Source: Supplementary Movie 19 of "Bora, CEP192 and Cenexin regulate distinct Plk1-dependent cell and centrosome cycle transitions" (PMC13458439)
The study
The authors deplete three proteins known to help activate the kinase Plk1 (Bora, Cep192 and Cenexin), singly or together, in human hTERT-RPE1 cells, and test how each affects cell-cycle and centrosome-cycle steps.

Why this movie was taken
It is the Bora siRNA recording from a live-imaging set used to time G2 phase; control and other depletions are in separate movies. The cells carry endogenously tagged mRuby-PCNA, whose nuclear pattern is used to stage cells: low and diffuse in G1, punctate in S, more uniform and brighter in G2, diffuse or largely excluded from condensed chromosomes in mitosis. The methods also list SiR-tubulin (microtubules) and SPY505-DNA (DNA). Colours are not stated; red is probably PCNA, and the blue/purple signal is not identified. Single panel. One image every 10 min; printed clock (hours:minutes) runs 00:00 to 16:50. Scale bar 5 µm.

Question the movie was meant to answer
How long does a Bora siRNA-treated cell spend in G2, and does it enter mitosis during the recording?

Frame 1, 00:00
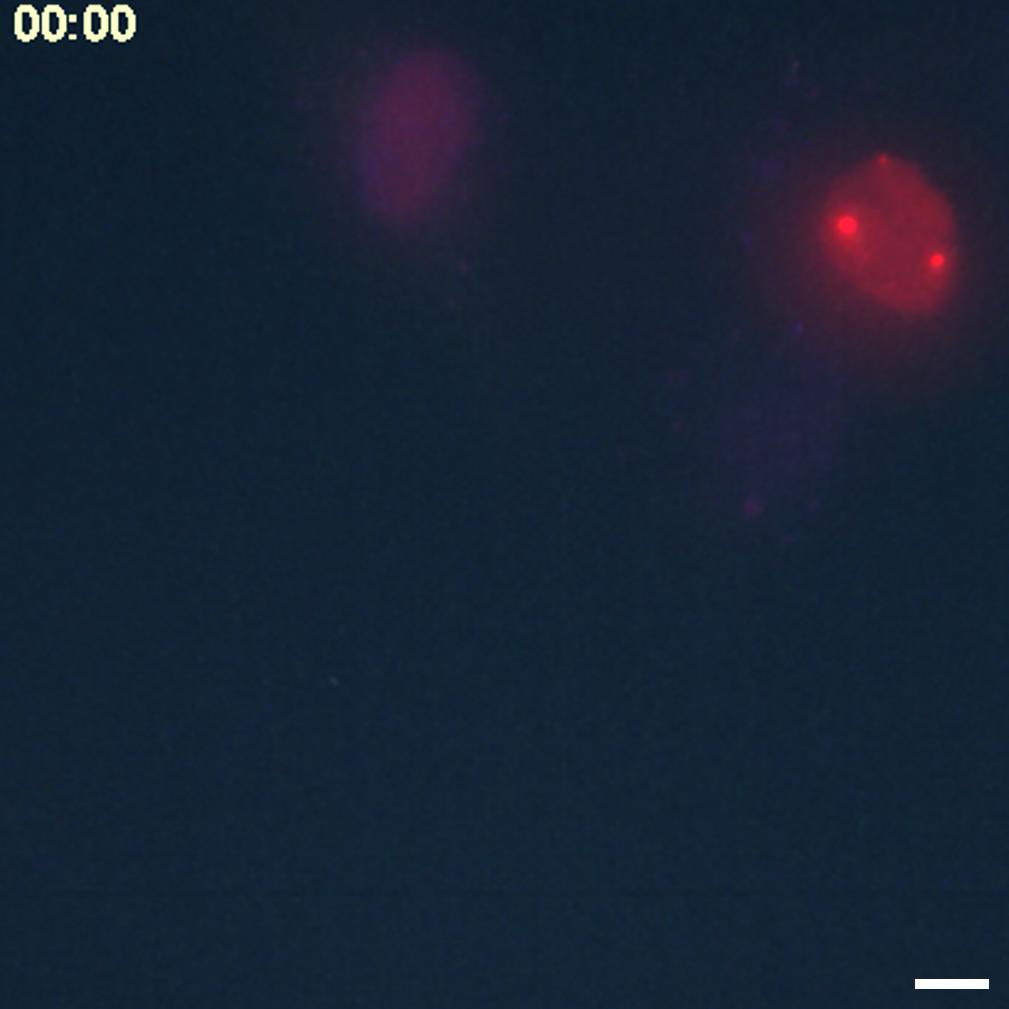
These are human RPE1 cells staged by PCNA, the sliding clamp that holds DNA polymerases on the template. PCNA gathers wherever forks are active, so its foci mark replication sites, and when they disperse, S phase has ended and G2 has begun. During G2, Bora, once phosphorylated by cyclin A-Cdk, helps Aurora A phosphorylate the Plk1 activation loop [PMC7812317]. Active Plk1 then promotes Cdk1-cyclin B activation, partly by favouring Cdc25 and opposing Wee1, and so drives mitotic entry. The experiment asks whether a cell short of Bora still makes that transition and how long its G2 lasts; Cep192 and Cenexin remain as possible alternative routes to Plk1 activity.

The brightest cell is probably in very late S phase. Its nucleus holds abundant PCNA, mostly diffuse, with two large foci and a smaller one at the rim, rather than the many fine puncta of early S. Late-replicating heterochromatin typically gives such a pattern, so the G2 clock has probably not started here. The neighbouring nucleus has weaker, even PCNA signal without foci, so it is not visibly replicating; it could be in G1, quiescence or G2, and it is slightly out of focus. A third, fainter body beside the bright nucleus carries weak signal of the probable DNA dye but almost no PCNA, so it is probably the nucleus of another, non-cycling cell. No cell shows mitotic features, and this frame cannot show how completely Bora was depleted.

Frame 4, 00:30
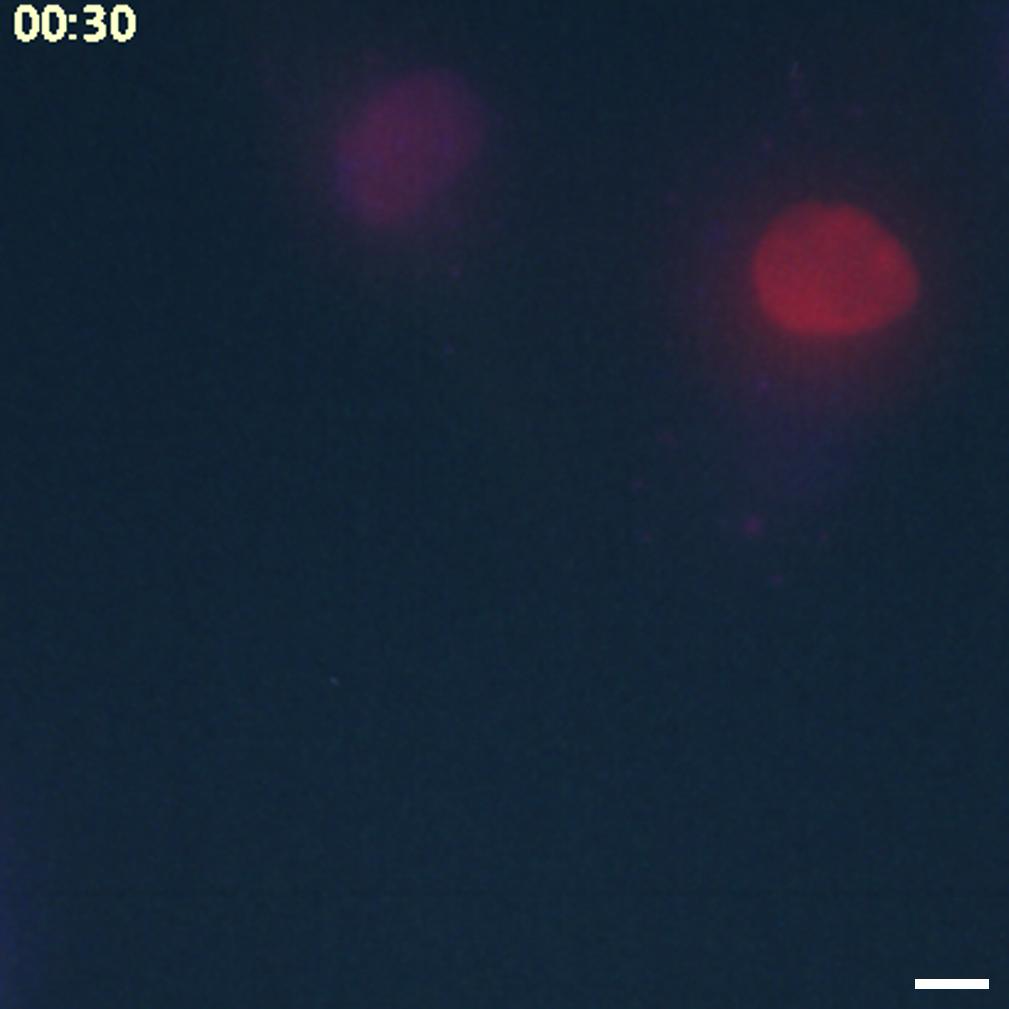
The bright cell is finishing DNA replication and crossing from S phase into G2. Its PCNA foci go in sequence: the small rim focus is lost by 00:10, the two large ones shrink and fade through 00:20, and by 00:30 PCNA is almost uniform, with at most a trace of the last focus. As the last forks converge, the ATAD5 complex is known to unload PCNA, which probably returns here to the nucleoplasmic pool. Focus drift could hide foci, but the nuclear edge stays fairly sharp and the dimming is stepwise, so real disassembly is likelier.

This supports the earlier late-S reading and puts the G2 start at about 00:30, within a frame or so. In other human cells, ending replication lifts a checkpoint brake on Cdk1 and Plk1, so Bora should start to matter about now. The nucleus also shifts and turns as the cell moves, while the neighbour's PCNA stays weak and even.

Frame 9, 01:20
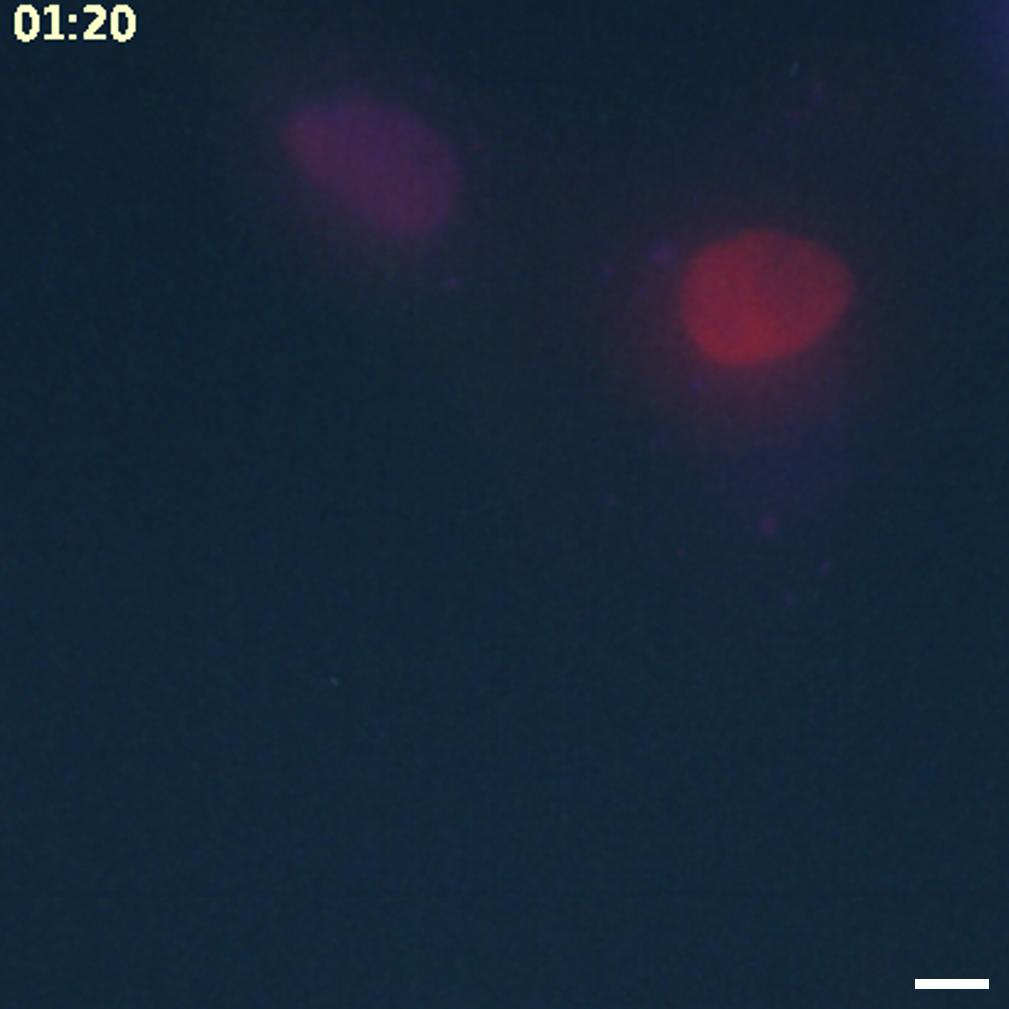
The cell is now in early G2, about 40 to 50 minutes in, with its genome apparently copied and no outward preparation for mitosis yet. The last trace of a PCNA focus, near the nuclear rim at 00:30, is gone by 00:40 and no focus returns, which places the S/G2 boundary between those two times and argues that the earlier loss was fork completion rather than foci drifting out of focus. PCNA stays inside a sharply bounded nucleus, so the envelope is intact, and the cell has not rounded up.

In other human cells, Cdk1 and Plk1 activities begin rising at this boundary and build over hours, so an unbroken interphase is expected this early even with normal Bora; it says nothing yet about a delay. The slight PCNA dimming may be bleaching.

The nucleus shifts toward its neighbour, probably as the cell migrates. The neighbour's nucleus turns and looks more elongated, with weak PCNA and no clear foci, so it still shows no sign of replication.

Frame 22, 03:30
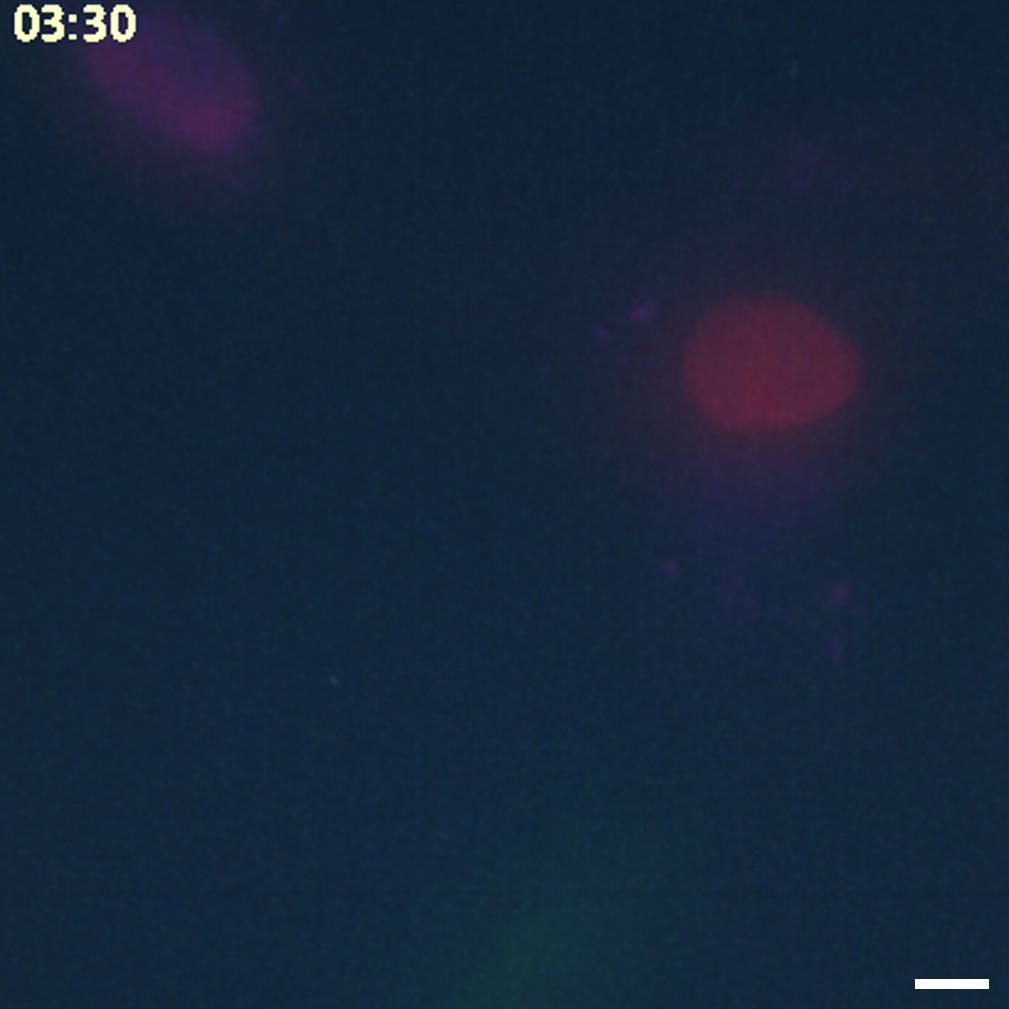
The cell stays in G2, now close to three hours after replication ended, and has not committed to mitosis. PCNA remains even, with no foci returning, inside a sharply bounded nucleus of nearly unchanged size, so there is no sign of re-replication, chromosome condensation or envelope breakdown. Cyclin B and Plk1 activity is probably still building below the entry threshold. The control cell in the companion recording takes about four hours from the loss of its foci to mitosis, so this duration does not yet reveal a Bora-dependent delay.

PCNA dims gradually rather than abruptly, unlike its dispersal when the envelope opens. The mean nuclear signal has fallen by roughly 30% since G2 began without the nucleus enlarging much, while the neighbour stays nearly level over this interval. Bleaching or focus drift could contribute, but falling PCNA levels after S phase are another possibility. The scattered puncta around the nucleus are probably vesicles.

The neighbour migrates away without forming clear PCNA foci. A diffuse signal in the probable SiR-tubulin channel enters far from both nuclei by about 02:50 and spreads, so it is perhaps the microtubule-rich edge of another, out-of-focus cell.

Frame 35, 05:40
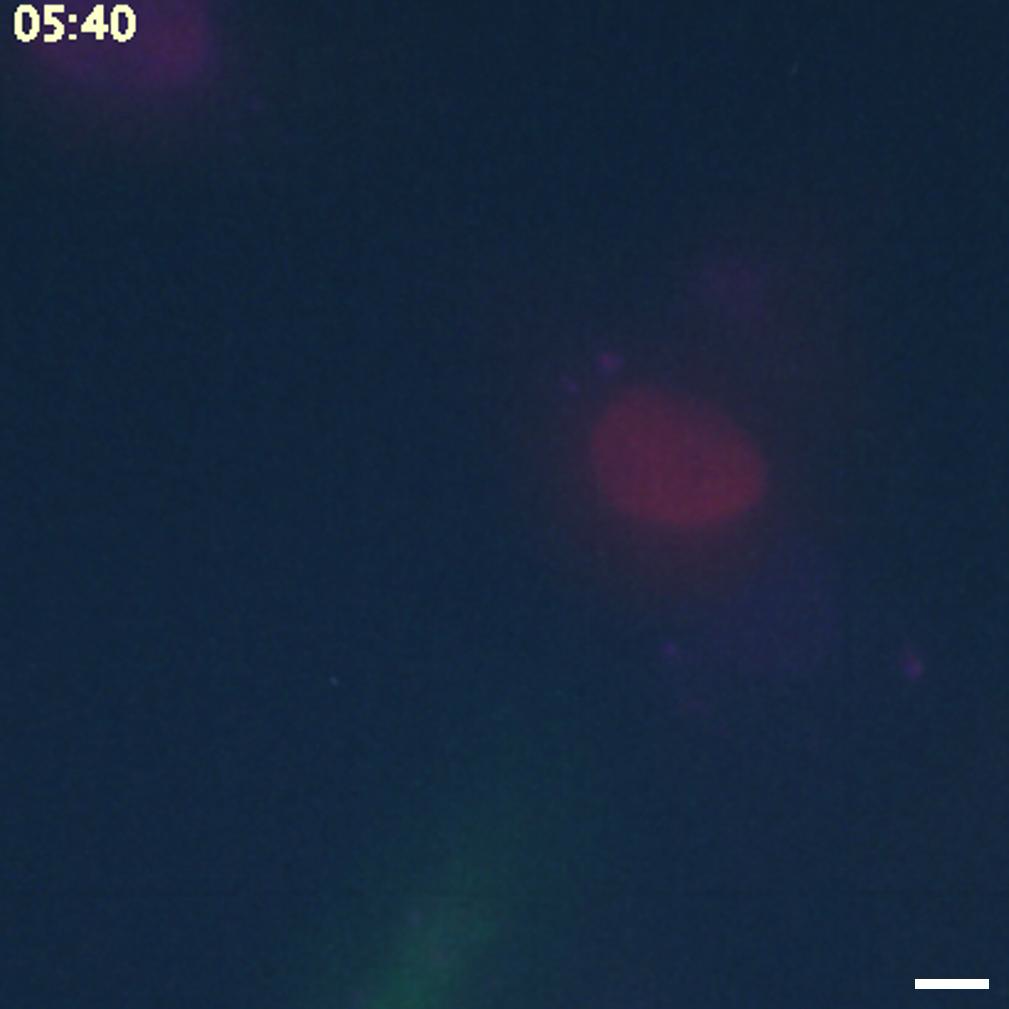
The cell remains in G2, now about five hours after its last replication focus disappeared, and still shows no commitment to mitosis. PCNA stays even and confined to a smooth, sharply edged nucleus, so the envelope is intact and there is no visible chromatin condensation or renewed replication. The control cell in the companion recording built a spindle about four hours after losing its foci, so this cell has already waited about an hour longer. That would fit Cdk1 and Plk1 activity building slowly with little Bora, but G2 length varies between cells, and damage or light stress could also hold a cell here.

PCNA continues to dim slowly, with no step that would mark envelope opening. The nucleus shifts and turns, with its long axis tilting markedly by 05:40, probably through cytoskeletal forces in a cell that is still migrating. The neighbour's nucleus lies partly outside the field, still without foci. The distant probable SiR-tubulin signal becomes a long, blurred streak, which fits the microtubules of a spread cell out of focus, though this remains a guess.

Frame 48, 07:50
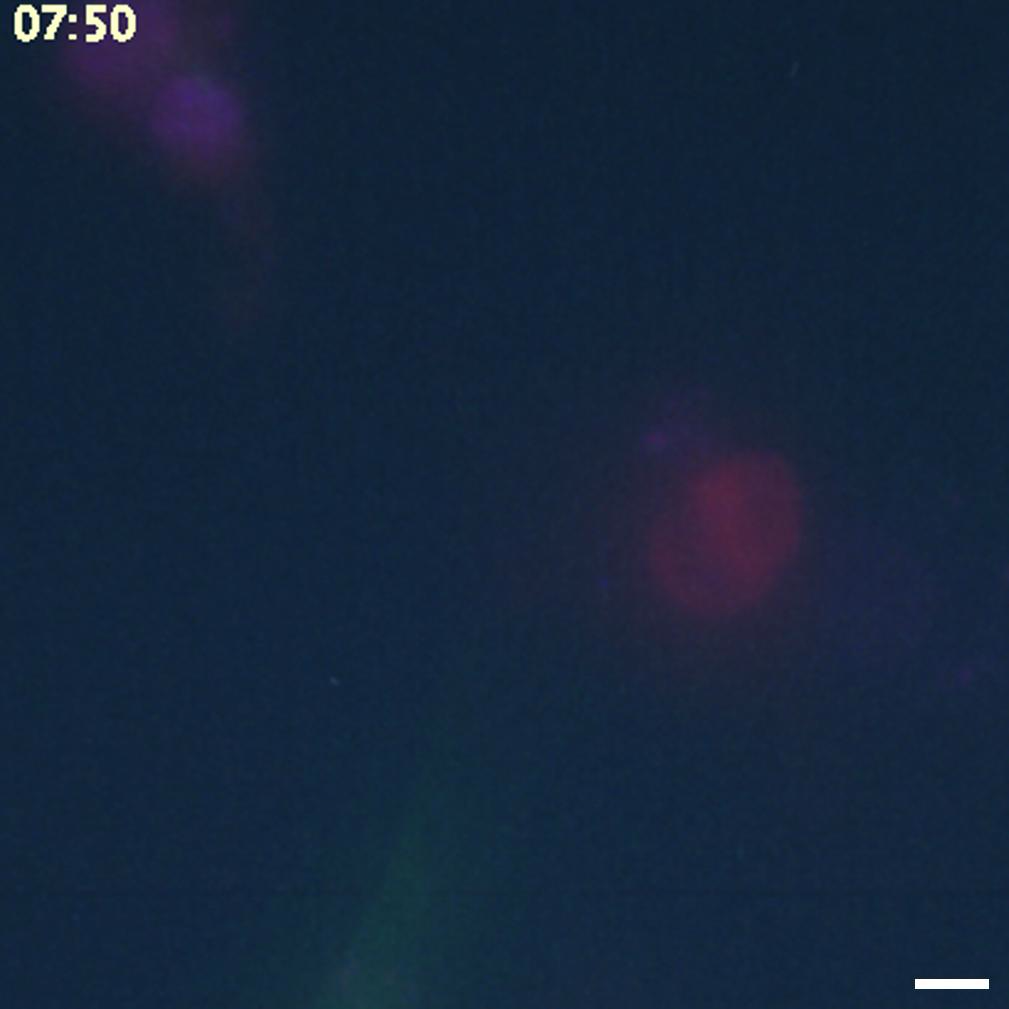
The cell is still in G2, a little over seven hours after replication ended and about three hours beyond the control cell's G2, so its delay is becoming more convincing. PCNA remains confined to the nucleus without replication foci, so the envelope has not opened. From about 07:10 the nucleus looks creased and compact, with PCNA stronger on one side beside the cluster of perinuclear puncta; its projected area drops from about 93 to 64 µm² and then partly recovers. Centrosome-linked forces can indent nuclei before mitosis, but this shape persists for 40 minutes without rounding or PCNA release, so folding or tilting of the nucleus under cytoskeletal forces is likelier.

The neighbour at the field's edge divides. At 06:50 its DNA condenses into bright clumps and its PCNA spreads through a rounding cell, as expected when the envelope opens. By 07:30 two DNA masses lie apart with a bright SiR-tubulin band between them, probably the spindle midzone; they separate further by 07:40, and by 07:50 PCNA is concentrating in a daughter nucleus. Bora siRNA therefore did not stop every cell, though how much Bora this one had lost is unknown. It showed no replication foci from 00:00 to 06:40, so unless blur hid them it was already in G2, for nearly seven hours or more, which is itself longer than the control.

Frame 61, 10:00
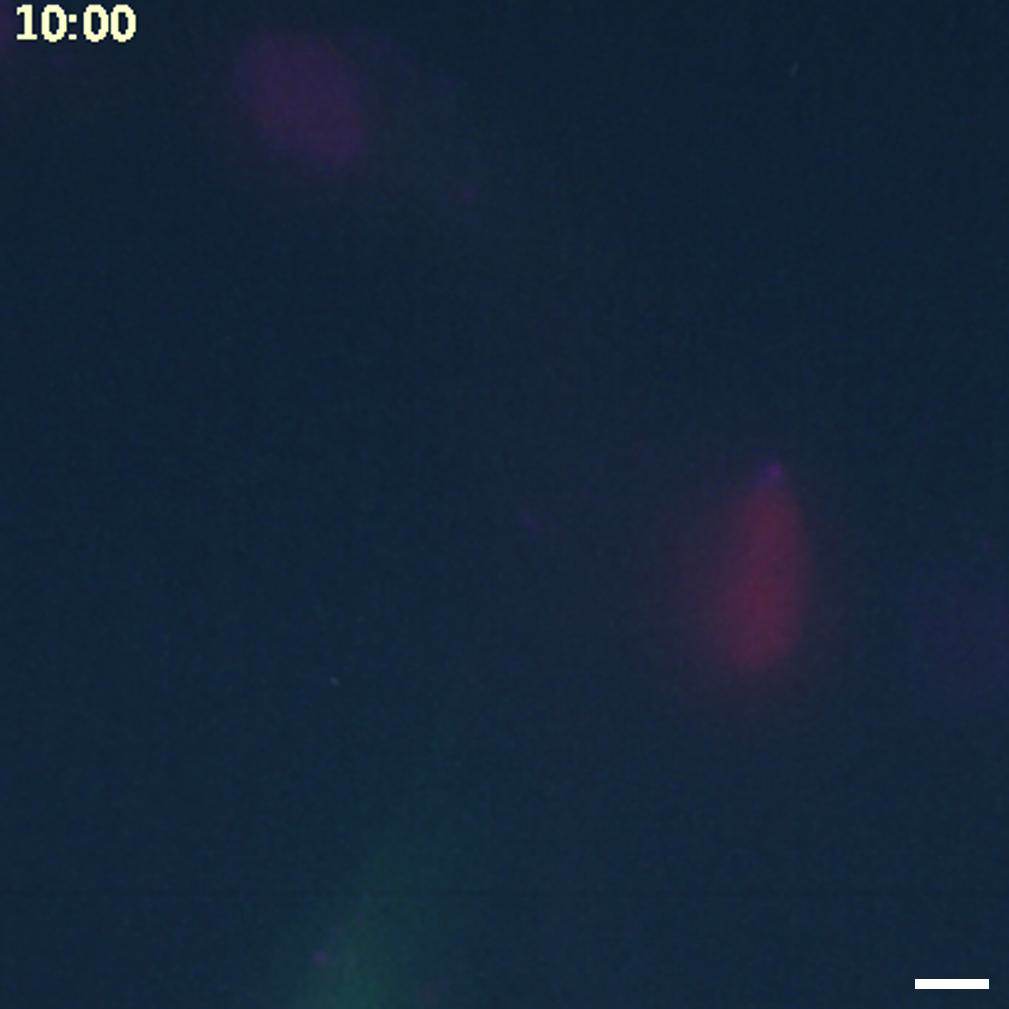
The cell remains in G2, now nearly nine and a half hours after replication ended, which strengthens the case for a delay or arrest. Its nucleus passes through a bright central crease at 08:10 to 08:30, smooths into an oval by 09:00, then narrows to a teardrop by 10:00. This bar-like outline is not a metaphase plate: PCNA still fills it, whereas mitotic chromosomes would exclude PCNA. The crease appearing and relaxing supports the earlier reading of folding or tilting. The perinuclear puncta gather into one spot at the tapered tip, where centrosome-linked microtubules may be pulling on the nucleus, although the spot's identity is unknown.

One daughter of the divided neighbour stays at the field's edge until about 09:50, its compact nucleus broadening as it flattens after mitosis. From 09:10 a larger, smooth oval nucleus with weak, even PCNA enters beside it, and both are in view together until the daughter leaves. The newcomer could be the sister or an unrelated cell, because its lineage was not followed. The long SiR-tubulin streak shows a nucleus at its base from 08:30 to about 09:40, marked by the probable DNA dye and holding little PCNA, which supports the guess that it is a spread cell.

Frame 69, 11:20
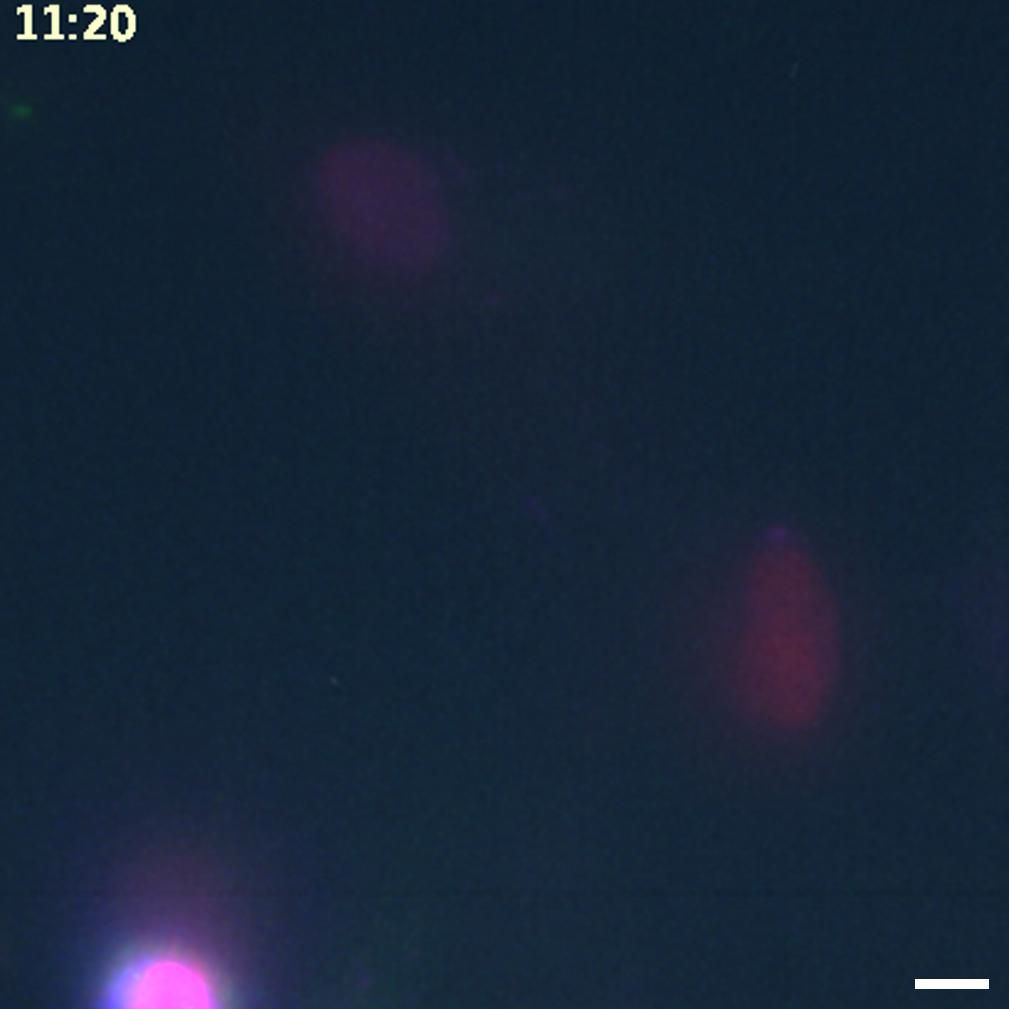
The cell is still in G2, about 10 hours 45 minutes after replication ended, with nothing to suggest that Cdk1 has reached the entry threshold. PCNA stays faint, even and enclosed. The nucleus broadens from a teardrop to a fuller oval by 10:20, from about 68 to 79 µm² in projection, and narrows again by 11:20, so the narrowing is a reversible shape change that recurs. The perinuclear spot stays at the nuclear tip and travels with it, as expected for material gathered near the centrosome. It does not visibly split, but as its identity is unknown, this says little about centrosome separation.

The other oval nucleus moves further in with weak, even PCNA and no foci, which fits G1. The tracked daughter of the divided neighbour does not come back into view, so whether the two are sisters remains unproven.

The spread cell's SiR-tubulin streak fades by 11:10. At 11:20 an intensely bright, round body appears nearby within one interval. Its saturated, mixed signal suggests a dead or floating cell more than mitotic rounding, and no link to the spread cell is shown.

